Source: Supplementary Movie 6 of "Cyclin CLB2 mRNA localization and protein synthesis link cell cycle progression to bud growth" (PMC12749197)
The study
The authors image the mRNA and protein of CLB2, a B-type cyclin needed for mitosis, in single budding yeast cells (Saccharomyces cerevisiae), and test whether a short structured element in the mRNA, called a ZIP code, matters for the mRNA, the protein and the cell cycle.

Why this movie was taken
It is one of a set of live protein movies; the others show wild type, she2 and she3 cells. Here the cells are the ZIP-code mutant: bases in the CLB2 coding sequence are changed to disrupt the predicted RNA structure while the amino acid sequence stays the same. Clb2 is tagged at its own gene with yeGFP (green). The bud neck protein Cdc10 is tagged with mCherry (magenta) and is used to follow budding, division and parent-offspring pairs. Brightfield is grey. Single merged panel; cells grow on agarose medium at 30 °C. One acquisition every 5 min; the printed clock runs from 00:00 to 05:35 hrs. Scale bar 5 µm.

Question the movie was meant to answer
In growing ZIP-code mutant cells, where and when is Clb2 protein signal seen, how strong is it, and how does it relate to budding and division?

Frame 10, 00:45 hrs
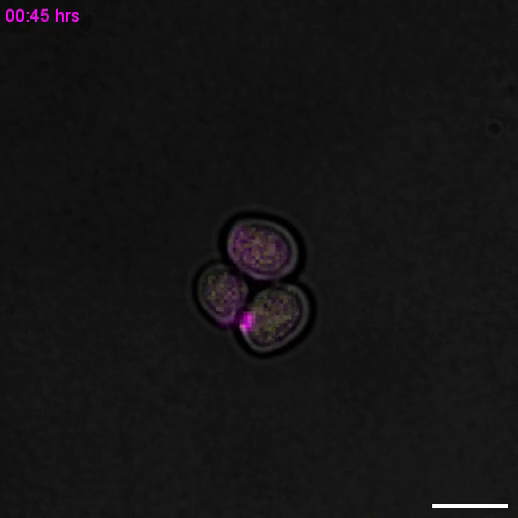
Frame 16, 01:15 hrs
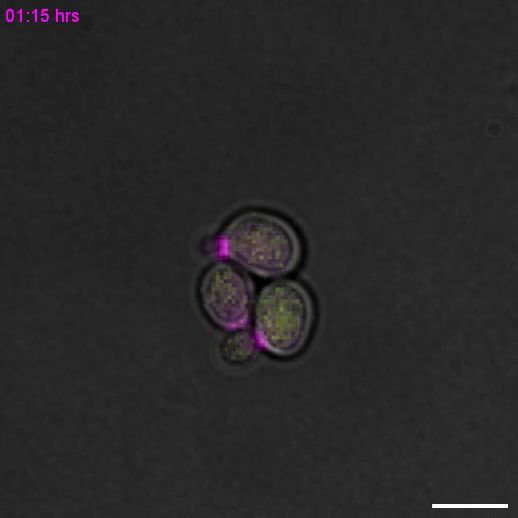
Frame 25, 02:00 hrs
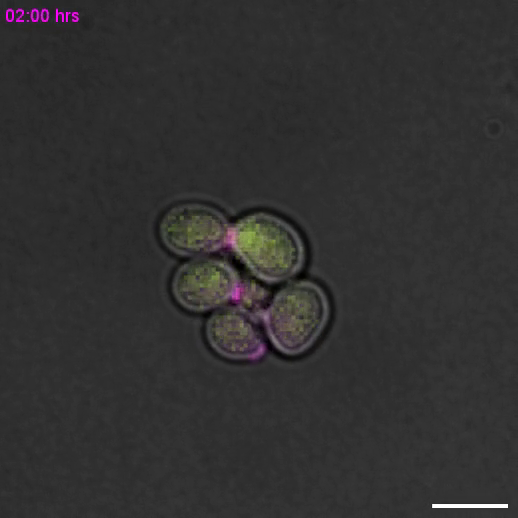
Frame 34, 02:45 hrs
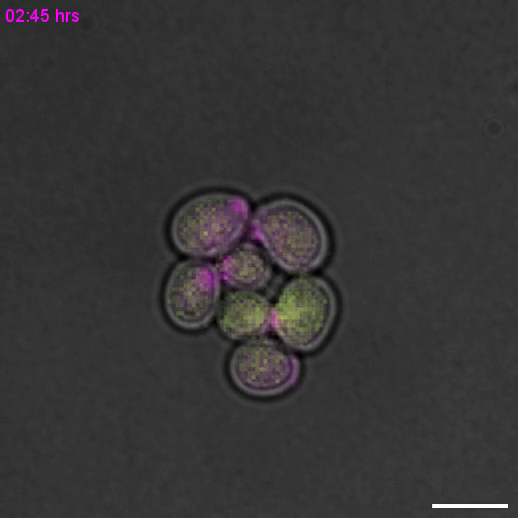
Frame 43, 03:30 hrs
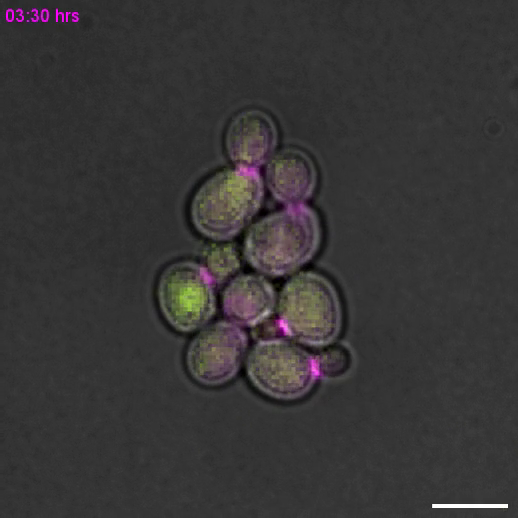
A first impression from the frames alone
A neck-associated Clb2 fraction may appear with the Clb2 peak and vanish at mitotic exit. Seen: young necks show almost pure Cdc10 signal. While the mother body is rich in Clb2, the neck band takes on a paler, mixed Cdc10-plus-Clb2 appearance. It returns to Cdc10 alone once Clb2 falls (02:20-02:30 in the neighbour). The change recurs in several cells, and the earlier notes do not mention it. Known: a bud-neck pool of Clb2 has been reported in wild-type yeast. Inference: Clb2 made from the ZIP-code-disrupted mRNA may still reach the neck, so neck targeting would be a property of the protein and not of mRNA transport. Blur from a nucleus parked beside the neck, or added brightfield, could produce the same look.

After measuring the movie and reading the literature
Pale bud necks probably reflect Clb2 beside them
The yeast bud neck looks paler when the cyclin Clb2 peaks because Clb2 signal is present there, but it almost never forms a peak on the neck ring and most likely comes from the nucleus lying against and passing through the neck.

Before mitosis Clb2 fills the yeast nucleus, which lies against the bud neck and later stretches through it. The first reader saw the magenta septin band turn pale while Clb2 was high and asked whether Clb2 itself sits on the neck. Raw channels, a nuclear marker and a neck-localisation mutant are not available, so the source of the signal is inferred.

The colour change is real. Red minus blue follows GFP and ignores brightfield and mCherry when nothing is clipped. In all 3 neck episodes measured, GFP at the band fell sharply at the end. At the neighbour's neck it is near zero in frames 16-20, 40-48 in frames 25-28, then 15, 5 and 2. At the first daughter's neck it drops from 28 to zero in one frame while Cdc10 barely changes. Young necks with brighter Cdc10 read near zero, so bleed-through is not the cause. Cdc10 fading and rising grey add to the neighbour's pale look.

A separate peak is almost never there. In 1 of 87 high-Clb2 detections the band exceeded both flanks by 10 units, and in 1 of 89 in raw green. These are repeated frames, not independent necks. Neck brightness relative to its flanks does not rise with Clb2 (0.82, 0.61, 0.60). It follows signal within a micrometre, with little added effect of the distant peak or Cdc10. In frame 29 bright patches remain, but away from a now dark neck.

Some measurements cut the other way. In frames 25-28 the neighbour's neck gained more than its flanks and was well above the space just outside it, so blur alone is not enough: GFP is inside the neck. A nucleus entering the neck, cytoplasm or a bound pool would each explain that. The absence of a peak is also weak evidence: an added band of 20 units passed both flanks in only 28% of detections, and 30 units in 60%.

Wild-type necks pale too, without a green peak, though the whitest one is clipped. she3 had 0 of 16 peaks; she2 offered one usable detection.

The paper's Fig. 3g shows Clb2-GFP bridging the neck in M phase in wild type and ZIP mutant, and its text cites neck Clb2 only under overexpression or blocked import. I judge the nucleus beside and within the neck the likeliest source, about 75%. A weak bound pool remains possible, about 12%. The claim that neck targeting is independent of mRNA transport is not supported by this movie. Unmerged, unbinned z-stacks with a nuclear marker would decide.

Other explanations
Septin-associated Clb2 pool, about 12%. For: neck GFP rises with Clb2, fills in relative to flanks in frames 25-28, is higher than just outside the neck, and goes at anaphase. Against: 1/87 local peaks, no relative rise over Clb2 classes, no added dependence on Cdc10.

Diffuse cytoplasmic Clb2 as the main source, without a nucleus in or near the neck, about 10%. For: mother and bud are both green in frames 27-28. Against: the steady gradient and dependence on the near flank.

Brightfield or mCherry only, about 3%. For: Cdc10 halves and grey rises. Against: R-B, insensitive to both, rises to 48 and falls to 2; young necks with about 140 Cdc10 units read near 0.

Display clipping: absent at the neighbour and first-daughter necks. In wild type the white neck has R and B at 255 in frames 15-24, so its unmixed dip is invalid; the green line means still dip between two lobes in frames 17-24, though some green pixels reach 254-255 in frames 18-23.

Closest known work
PMC12749197 (opened): nearest. Same strain and movie; Fig. 3g already shows Clb2-yeGFP across the neck in M-phase ZIP-mutant cells. It does not describe the pale septin band or its time course, and that is all that is left as new. PMC2997804 (opened): states Clb2 is among Swe1 regulators at the bud neck; no Clb2 imaging in passages read. PMC4429581 (opened): model paper; says CLB2 mRNA is in the bud while the protein is throughout the cell. PMC8888506 (opened): Cdk1-Clb2 phosphorylates cytokinesis proteins; no Clb2 neck imaging in passages read. The primary neck-localisation reports (source refs 29-31) were not found by my searches and not read.

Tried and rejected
Automatic axis with a poor start point followed the wrong neck (redone). The mother's first episode was mistracked. R-B unmixing gave an impossible grey spike at the wild-type neck, traced to clipping. Small local rises at the first daughter's neck in single profiles averaged to +3, +3, -15, -2 against flanks. Two detections exceeded both flanks by 10 units in all Clb2 classes (frames 66 and 67), at most one in the high class. In-cell control points were chosen for being green, are biased upward and are not used.

